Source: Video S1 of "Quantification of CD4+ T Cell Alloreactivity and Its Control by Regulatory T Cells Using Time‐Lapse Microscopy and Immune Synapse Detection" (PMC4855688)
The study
The authors use in vitro time-lapse microscopy of recipient-strain CD4+ T cells mixed with donor-strain dendritic cells (DCs), measure how long individual T cells and DCs stay in contact, and ask whether this relates to transplant outcome and to regulatory T cells.

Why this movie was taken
It is the basic example of the assay. Sorted CD4+ T cells (2 × 10^5) from CBA Foxp3-GFP mice were combined with bone marrow-derived DCs (1 × 10^5) from B6 CFP mice, an allogeneic pairing, in 200 μL medium in a flat-bottomed chamber at 37°C. The caption mentions no graft or blocking reagent. Single panel: transmitted (polarized) light overlaid with CFP and GFP. DCs are large and blue (cyan on screen); Foxp3− effector T cells are colourless; Foxp3+ regulatory T cells are green. ×20 magnification, one image every 20 s for 40 min (120 frames stated). No clock or scale bar is visible in the frames supplied.

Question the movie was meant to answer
Can the three cell types be told apart and followed, and how do T cells behave around allogeneic DCs, including how long individual contacts last?

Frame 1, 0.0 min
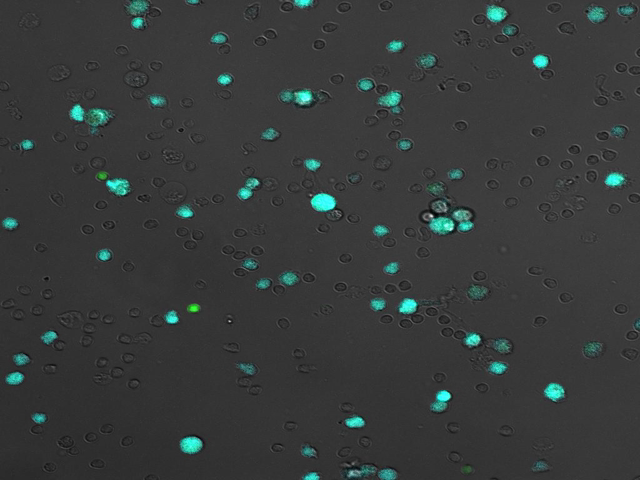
This culture reduces the first step of direct allorecognition to two partners: CBA CD4+ T cells meeting B6 DCs that carry foreign MHC class II. In other systems, T cells scan DCs by actin-driven crawling and brief LFA-1–ICAM-1 adhesion. A sufficiently strong TCR signal can make a T cell stop and form a lasting synapse, and Tregs often bind DCs tightly, partly limiting costimulation through CTLA-4. Only a minority of unprimed T cells should recognise any one foreign MHC, so the assay asks which contacts are passing touches and which persist.

The populations are already mixed but mostly dispersed. CFP-expressing DCs are generally larger, rough-edged and variable in brightness, a few of them clumped together; small unlabelled cells, mostly Foxp3− T cells, outnumber them. Foxp3-GFP marks only a few Tregs, one lying beside a DC and another with no DC touching it. Most T cells are round, though some are elongated, which suggests polarisation for crawling. Larger, granular unlabelled cells are probably CFP-low DCs or dying cells, so lack of label alone does not identify an effector T cell. Several T cells abut DCs, but a single frame cannot separate adhesion from chance settling.

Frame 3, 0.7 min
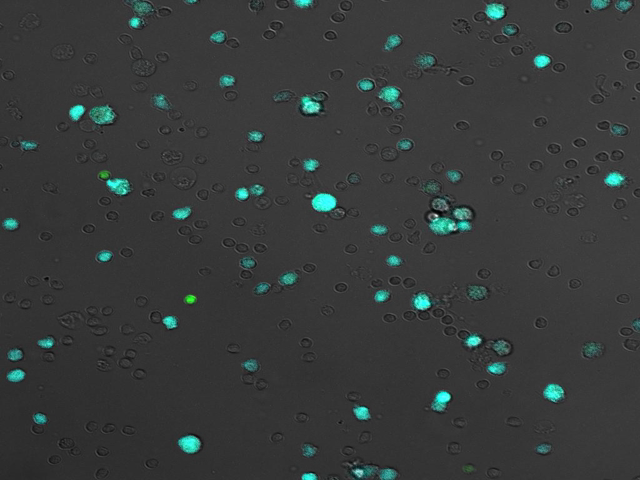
Contacts are already being made and lost through independent movement by both partners. Neighbouring cells travel in different directions while others stay put, so shared medium flow cannot explain all the motion, although passive rolling may add to it.

One DC near the centre shifts by about its own width in 40 s, from an open spot to the edge of a T cell. Another moves toward the strand-like material beside it and comes up against a row of T cells that had been just below it, so DCs bring about some meetings themselves, probably by extending and pulling on actin-rich processes. At a bright DC on the opposite side, a T cell slips around the rim and appears to come off, as expected of scanning without a strong stop signal.

One Treg stays beside its DC, while the other, still free, moves a short way and rounds up. Forty seconds is too short to call the first contact stable.

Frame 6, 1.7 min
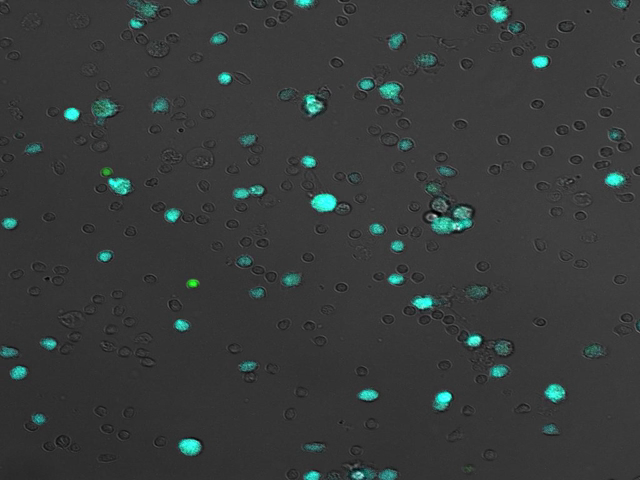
T cells are behaving differently around similar DCs, with some contacts holding while others slide or open. Below the centre, one DC elongates and keeps one T cell at its edge, while a second T cell, initially beside the first, creeps around and pulls clear. Near the middle, a T cell slips from beneath a DC to its side while staying close, which fits scanning over the membrane. The row of T cells beneath the strand-associated DC stays roughly in place as that DC flattens, so those contacts outlast a minute, though crowding could hold them too.

DCs again bring about meetings: one moves about its own width into a nearby T-cell pair. DC shape change and travel probably reflect actin remodelling.

The first Treg remains beside its DC. The free Treg keeps moving, slowing toward the end, and the nearest DC moves off separately, so they separate without pairing. Some nearby cells share the Treg's direction while others stay still, so local drift may contribute.

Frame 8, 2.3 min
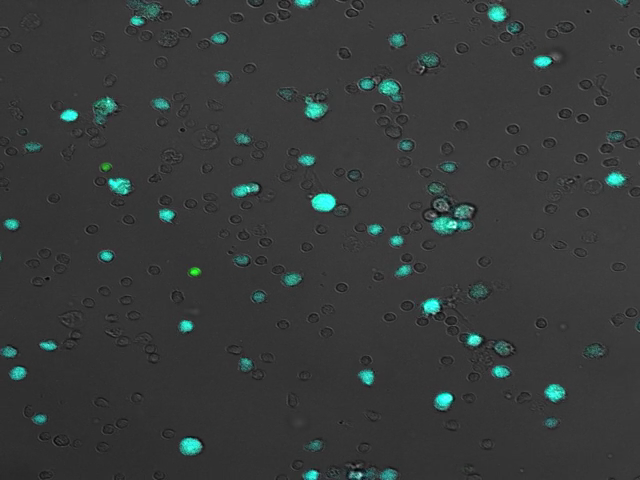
DCs keep crawling and reshaping, and their movement both makes and breaks contacts. The strand-associated DC rounds up and shifts along its row of T cells. The trailing T cell is left behind a clear gap while others stay at its rim, so part of that row was held only loosely. Near the centre, another DC tilts into two T cells and leaves a third. Below the centre, a DC shortens while one T cell slides around its edge without leaving, as in scanning; a second DC draws up close to a T cell, forming a pointed end.

Many free, mostly round T cells shift the same way, as does the free Treg, while many DCs hold position. Passive drift therefore probably contributes to some separations, and T cells that stay put beside DCs are better candidates for adhesion.

The first Treg has edged outward, with a narrow gap seeming to open, which weakens the case for a stable Treg–DC contact.

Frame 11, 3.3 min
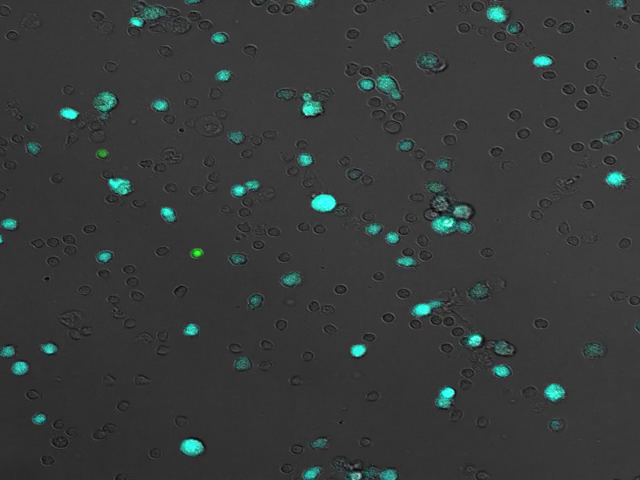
The first Treg is now clearly off its DC: it moves more than its own width away while the DC stays put, so this was at most a brief, weak contact. Many unlabelled T cells and the free Treg shift the same way by a similar distance, so drift may have carried it off. The separation shows poor adhesion rather than active departure.

Below the centre, the T cell that had been sliding around a DC also comes off, and a gap opens by 3.0 min. The neighbouring DC with a pointed end first travels with its T cell, then points sideways, moves that way and rounds up with a narrow gap between them. This suggests the DC's own shape change, probably actomyosin-driven, helped loosen the contact.

Other pairings hold. The strand-associated DC stretches over its row of T cells, leaving a thin tail behind, and a DC right of centre shifts and flattens with a T cell still at its rim, making it a better candidate for real adhesion.

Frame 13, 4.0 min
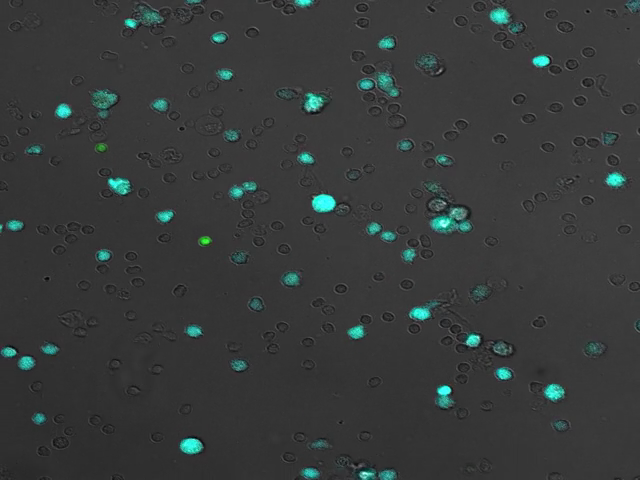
One DC–T-cell pairing that seemed to be loosening now moves as a unit. The DC that had just rounded up below the centre stretches a pointed end toward its T cell by 3.7 min, then both travel about one DC width while their spacing barely changes. Another T cell just ahead stays put, so drift alone is an unlikely cause; a fine actin-based process may link them, though none is resolved. The narrow gap at 3.3 min was therefore weak evidence that this contact had been lost.

Right of centre, the flattened DC reorients and shortens while a T cell remains at its rim and another lies alongside. Contact surviving such remodelling favours adhesion, but does not show TCR recognition.

The free Treg moves on without pairing, partly in the direction many neighbouring T cells shift. The first Treg moves little and remains away from its former DC, with no re-engagement.

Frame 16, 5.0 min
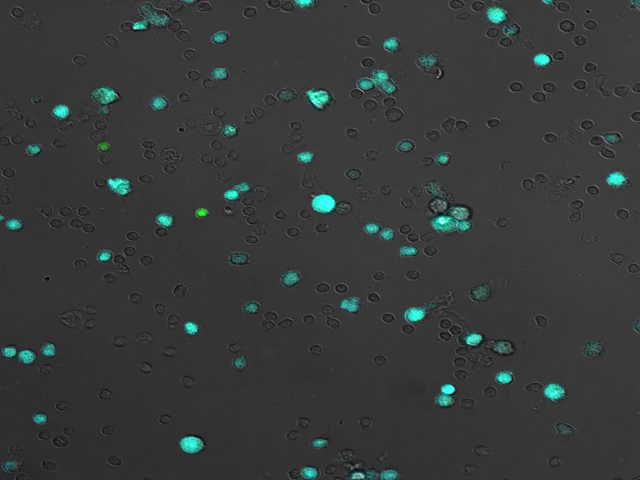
The DC–T-cell pair below the centre turns out to have only a temporary link. The DC travels on for roughly its own width with the T cell close by, but at 5.0 min it has become two-lobed and a gap about a T-cell wide has opened. Moving as a unit at 4.0 min therefore did not mean stable adhesion. The DC's own retraction or change of course probably helped break the contact.

The strand-associated DC shifts slightly while the T cell beneath it shifts with it, so that pairing remains a better candidate for adhesion. Near the top, a rough-edged DC changes outline at every time point while barely travelling, probably through actin-driven ruffling.

The free Treg covers over two cell widths, passing its nearest DC without contact. Nearby T cells move the same way but less far. The Treg may be crawling, yet its round shape also allows uneven drift or rolling. The first Treg barely moves and does not re-engage.

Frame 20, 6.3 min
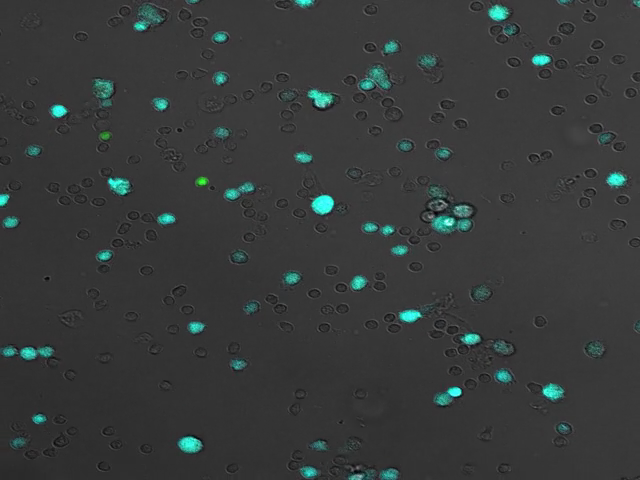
The DC below the centre that had just lost its T cell quickly meets others. By 5.3 min its two lobes have drawn into a compact body and it has moved up against a nearby T-cell pair. It then shifts sideways along the lower T cell and settles between this cell and two on its far side, one of which is the partner it lost at 5.0 min. The lower T cell barely moves for the rest of the interval while its former neighbour travels away, so it is a better candidate for adhesion, though a narrow gap may remain. One DC thus trades T-cell partners, and can come back close to an old one, within minutes, probably through actin-driven reshaping.

Other DCs crawl out of meetings: one below the large cluster leaves the T cell beside it. The strand-associated DC stretches but still has T cells close by.

The free Treg advances over two cell widths, gradually slowing, without touching the DC pair it passes. A small dark particle beside it moves a similar way, which strengthens the case for drift. The first Treg shifts about one cell width together with a neighbouring T cell and forms no clear DC contact.

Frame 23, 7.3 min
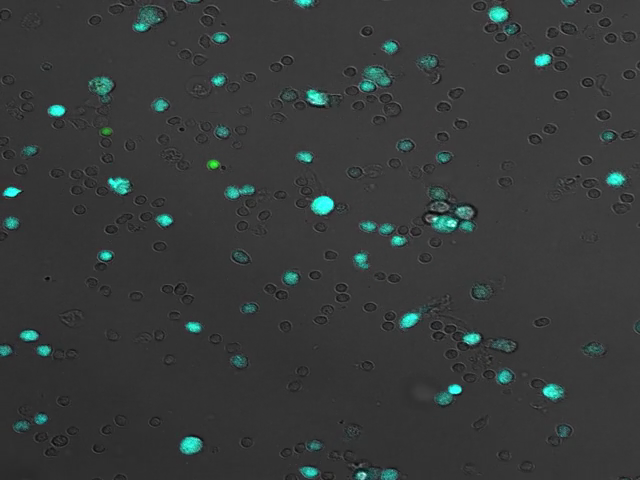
The DC below the centre now leaves all the T cells it had just met, so its contacts were brief sampling rather than a stop. A gap to the T cell on one side appears by 6.7 min, and the DC's edge is still near the T cells on the other side at 7.0 min. By 7.3 min it has moved about its own width away and become two-lobed again, probably through actin-driven protrusion and retraction. The lower T cell I called a better candidate for adhesion at 6.3 min did not hold.

DCs also regroup among themselves: one joins a pair right of centre, while the middle of three abutting DCs at the far side slips out of line by 7.0 min. In contrast, the DC just below the strand-associated one keeps T cells at its rim, though crowding could contribute.

The free Treg moves over one cell width with the dark particle alongside, fitting shared drift or attached debris. The first Treg barely moves, and neither clearly engages a DC.

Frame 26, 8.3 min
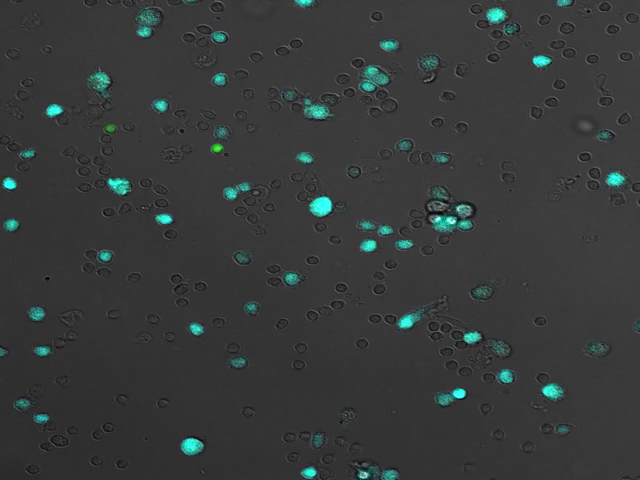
DCs keep switching from protruding to contracting, and this keeps rearranging their meetings. The DC below the centre, two-lobed at 7.3 min, draws into a compact body by 7.7 min, then travels over half its own width toward a DC pair, stopping short of contact and carrying no T cell with it. Nearby DCs hardly move, which favours crawling, probably by actomyosin contraction, over drift. Higher up, a ragged DC spreads out by 8.0 min, then within 20 s shifts most of its own width off its unlabelled neighbours, trailing a small lobe. That neighbourhood was therefore not a fixed cluster.

At a DC just left of and below the centre, two T cells slip from beneath it to its side while it stays put. Free T cells nearby shift similarly, so drift past a weakly adhesive surface explains this as well as scanning does. The strand-associated DC stretches out again with T cells still close.

The free Treg advances about one cell width with its dark particle; the first barely moves. Neither clearly engages a DC.

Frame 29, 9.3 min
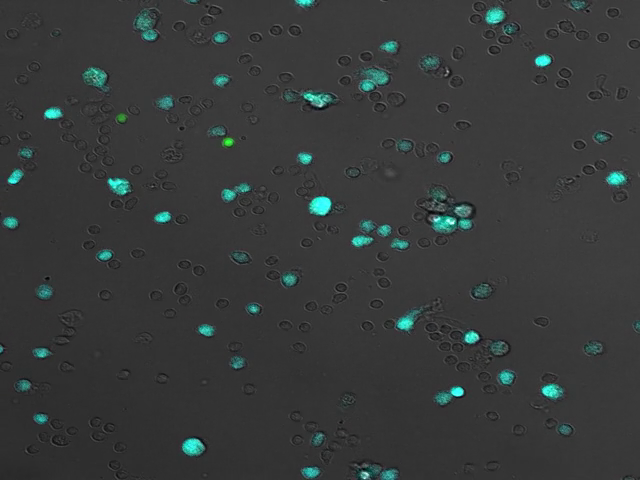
The free Treg now makes its first visible DC contact. It closes on the dim DC above it, and their edges meet by 9.0 min as the DC becomes angular on that side. By 9.3 min the DC has flattened and shifted the opposite way, while the Treg slides along its rim. The dark particle keeps its former course and pulls ahead, so it was not firmly attached. The Treg's path bends sideways at the DC, consistent with weak adhesion or simple obstruction, and drift may have brought it there. The first Treg shifts over one cell width, as do nearby T cells, without clearly engaging a DC.

The DC below the centre reaches the lower edge of the DC pair by 9.0 min, then stretches sideways and a narrow gap opens, so DC–DC contacts can be brief too. The ragged DC rounds up, then protrudes and spreads back against the neighbours it left, probably through renewed actin-driven extension. Its earlier departure was only temporary.

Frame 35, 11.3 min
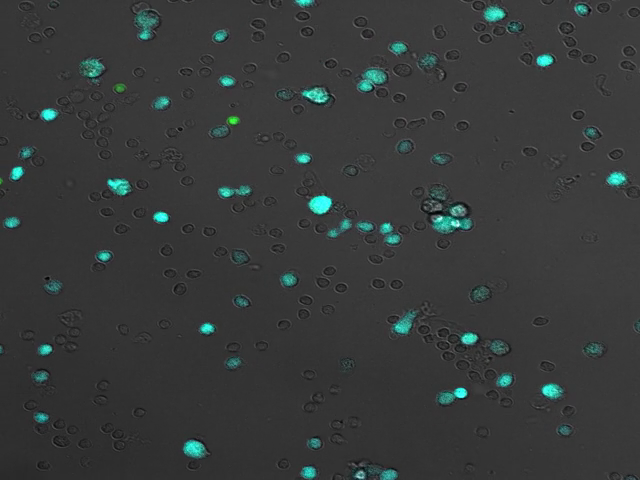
The Treg's contact with the dim DC now lasts just over 2 min, but it travels around the DC rather than stopping. It pauses beneath the DC until 9.7 min, then slides along the rim to the far side, still close against it at 11.3 min. From 10.0 min its speed and direction nearly match those of the first Treg, which moves steadily over two cell widths without a clear DC contact. The simplest reading is drift past a partial obstacle, perhaps with weak adhesion; whether it now stays on the far side will be a better test of binding.

The DC below the centre leaves the DC pair. It advances from 10.3 min and draws out into two lobes joined by a thin bridge by 11.3 min, beside T cells near the large bright DC. One cell pulling its rear behind an actin-driven front would explain this, and the still-connected lobes argue against division.

The strand-associated DC keeps its T cells close. A third Foxp3-GFP cell appears at the field's edge without clearly engaging a DC.

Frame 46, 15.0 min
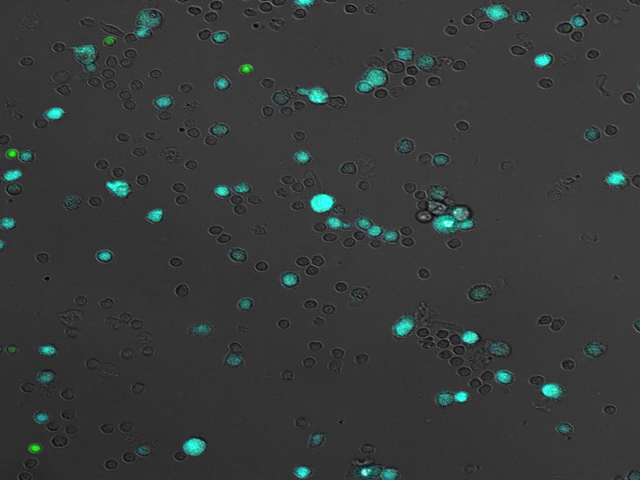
The free Treg fails the binding test. It leaves the dim DC by 12.0 min, meets the next DC's lower edge at 13.3 min, rounds its side and is off again by 14.3 min. Both contacts fit drift past weakly adhesive obstacles, since many T cells still shift the same way.

The third Foxp3-GFP cell behaves differently. A bright DC stretches toward it by 12.7 min, and it then sits between this DC and a dimmer one. It leaves the bright DC but stays against the dimmer DC through 15.0 min, moving less than half as far as the free Treg after 12.7 min. This is the best Treg adhesion candidate so far, though obstruction is possible.

The two-lobed DC draws into one body by 12.0 min, strengthening the case against division. CFP can also dim and return in a living DC: a small DC near the first Treg turns diffuse at 12.3 min and is bright again by 13.0 min. Left of centre and lower down, a compact DC loses over half its visible CFP between 13.0 and 13.3 min and stays diffuse to 15.0 min. Its neighbours keep theirs, so bleaching is unlikely, but reversible spreading, a focus change or leakage all remain possible.

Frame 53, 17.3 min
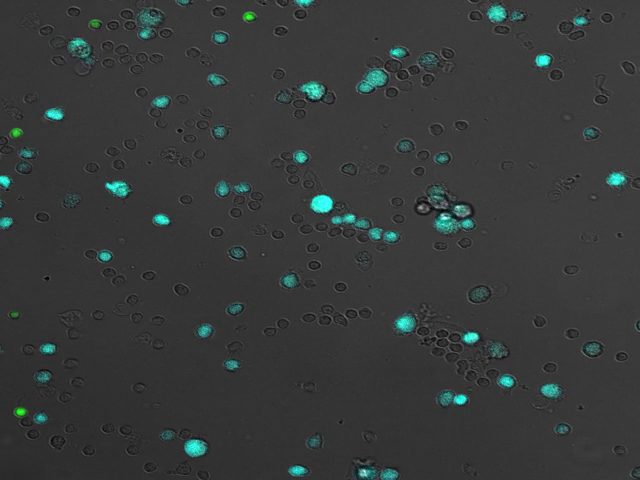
The third Foxp3-GFP cell slides around the dimmer DC's rim and is off it by 16.7 min, while that DC stays nearly still. It was therefore a contact of a few minutes, not a stop. The free Treg travels about four cell widths without engaging a DC. Another Treg, near the lower edge, approaches a DC, but a gap remains. Many T cells still shift the same way, so drift explains much of this motion.

Several T cells collect along the underside of the DC chain by the large bright DC, as expected if drifting cells meet a partial barrier; adhesion may help retain them. In that chain, one DC goes from two-lobed to compact and back to two-lobed, probably through repeated actin protrusion and contraction.

The DC left of centre that turned diffuse at 13.3 min is compact and sharp-edged again by 17.3 min, with most of its CFP signal back. Leakage would not reverse, so it probably spread and rounded up again, perhaps with a change of focus.

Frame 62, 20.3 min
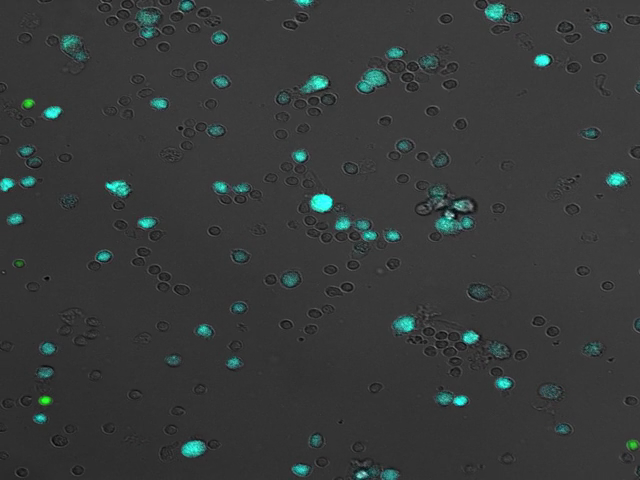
Most T-cell–DC contacts still behave as brief touches past a slow obstacle. At a small DC left of centre, one T cell passes over the top and is clear by 18.7 min. Another skims its far side and is gone by 20.0 min, while the DC barely moves. These T cells travel the same way as many others, so drift with weak adhesion suffices.

The next DC along takes a more active part. Between 19.3 and 20.3 min it shifts most of its own width across the drift as T cells reach it, ending close to several of them. This favours crawling, probably actin-driven, over passive transport.

Two Tregs leave the field. Another nears a bright DC and one near the lower edge passes close by its DC, but narrow gaps remain.

Near the lower right, a compact DC is steadily losing its CFP, to about two-fifths of its earlier level by 18.7 min and under a fifth by 20.3 min. Its outline keeps its size and neighbouring DCs stay bright, so leakage of cytosolic CFP through a failing membrane fits better than spreading, bleaching or a focus change.

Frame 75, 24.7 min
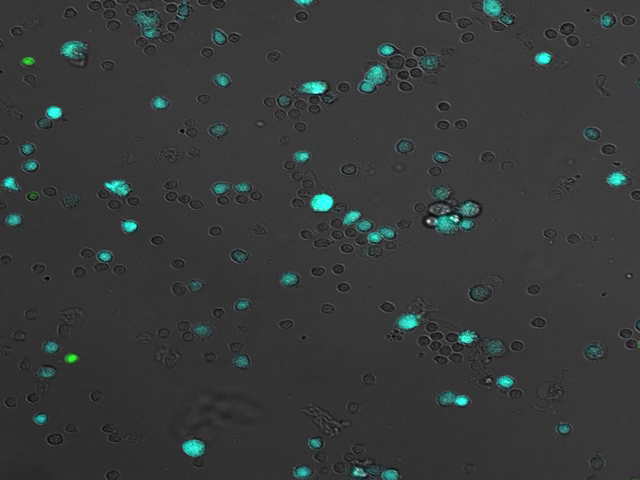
Some DCs are themselves loosely attached, so drift can carry both partners. A dim DC in the lower left travels four to five of its own widths in the same direction as many T cells, slowing after 22.7 min, and ends against a T cell that drifted up nearby. That meeting needs neither scanning nor chemotaxis, although the DC may also crawl. Firmer DCs act as barriers: one stays put as T cells gather on its upstream side, while the next creeps across the drift as T cells pass, probably by actin-driven movement.

Tregs pass DCs without binding. One bright Treg and a dimmer one, travelling beside an unlabelled T cell, each come within about half a cell width of a DC and move on, with no contact visible.

The lower-right DC that was dimming did not recover: its CFP is essentially gone by 21.7 min, leaving a granular remnant. Complete loss over about five minutes favours a leaking membrane and death. Another DC becomes diffuse and dim between 22.7 and 23.3 min, but spreading or focus change remains possible there.

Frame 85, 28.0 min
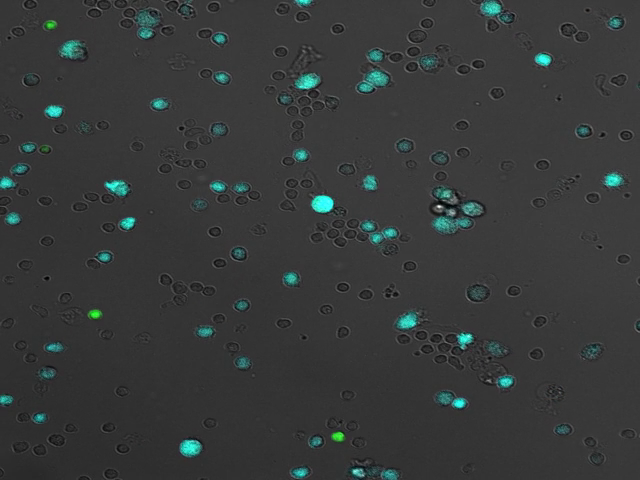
Medium flow now has a clear tracer: a clump of debris sweeps from near the lower edge, past the large bright DC, to the ragged DC near the top by 28.0 min. It travels the way most T cells drift, but several times faster, probably because it floats above the floor where flow is slower. T cells packed beneath the DC chain, beside the large DC and under the ragged DC largely stay as it passes, so crowding or adhesion must retain them.

Within that chain, the DC nearest the large one elongates by 25.7 min, pulls off by 26.3 min, then rounds up and moves about two widths away while its neighbours hold. Shape change, probably actomyosin-driven, likely helped release it, with flow assisting. The loosely attached dim DC leaves the T cell it had met and appears to drift several more widths, so that contact was brief.

The dim Treg slows as it reaches a DC's side, though adhesion is unproven. A newly arrived Treg passes another DC with a gap.

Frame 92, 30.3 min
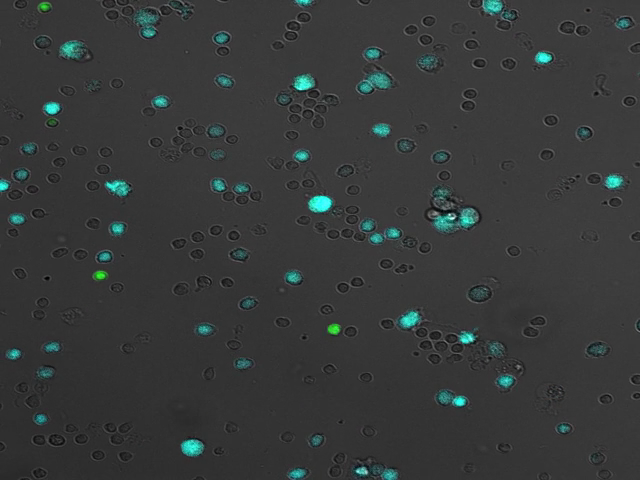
Adhesion is proving selective as the drift continues. The packed T cells beside the large bright DC thin out, so crowding probably explained much of the hold I noted at 28.0 min. The group between the strand-associated DC and the DC just below it is different: individual T cells keep their places, and one has stayed at the lower DC's rim since about 13 min. That is a good candidate for adhesion, though the strand and close neighbours may help trap it. T cells under the ragged DC also remain after the debris has passed.

Left of centre, a row of unlabelled T cells breaks up and drifts on, leaving two larger cells behind. One nearby T cell meets a DC by 28.7 min, slides over its rim and is clear by 30.3 min. The DC reshapes but barely travels, so this was brief contact. Lower down, another T cell stays just downstream of a DC throughout, but a T cell with no DC touching it also stays put, so floor adhesion could explain both.

The DC released from the chain reshapes and moves about three more widths, probably with drift. The loosely attached dim DC brushes a DC pair at about 29 min and drifts on. A bright Treg travels about eight cell widths without engaging a DC. The dim Treg leaves its first DC, then slows beneath another; whether it binds remains unclear.

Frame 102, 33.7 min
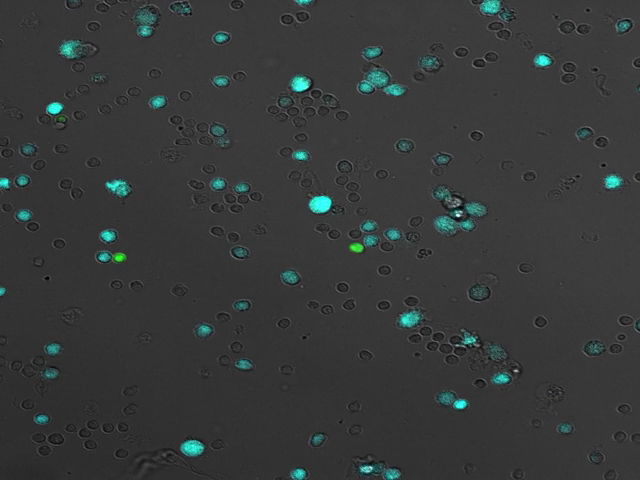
Tregs are again being slowed at DCs, and one now makes a clear sliding contact. One bright Treg reaches the underside of a DC by about 31.0 min, then creeps round to its side and is still touching at 33.7 min, while the DC stays put. A hold of over two minutes fits weak adhesion and scanning, though drift past an obstacle looks similar. The dim Treg stays close beneath its bright DC throughout, but on the upstream side with T cells around it, so obstruction may hold it. Another bright Treg drifts about six cell widths and only now reaches the DC chain.

The DC just above the first Treg's partner shifts about half its width against the drift, which favours crawling. DCs also catch one another. The DC released from the chain joins a pair by 32.3 min and flattens against it. The loosely attached dim DC meets another DC at about 31.0 min and, unlike before, stays, although it too lies upstream where its partner could simply block it.

Below the strand-associated DC, the DC with long-held T cells turns ragged and granular and loses about two-fifths of its visible CFP between 32.3 and 33.7 min, perhaps blebbing as it dies. The T cells stay packed beside it. Elsewhere, T cells gather beneath an already crowded DC, so blocked drift probably helps build such clusters.

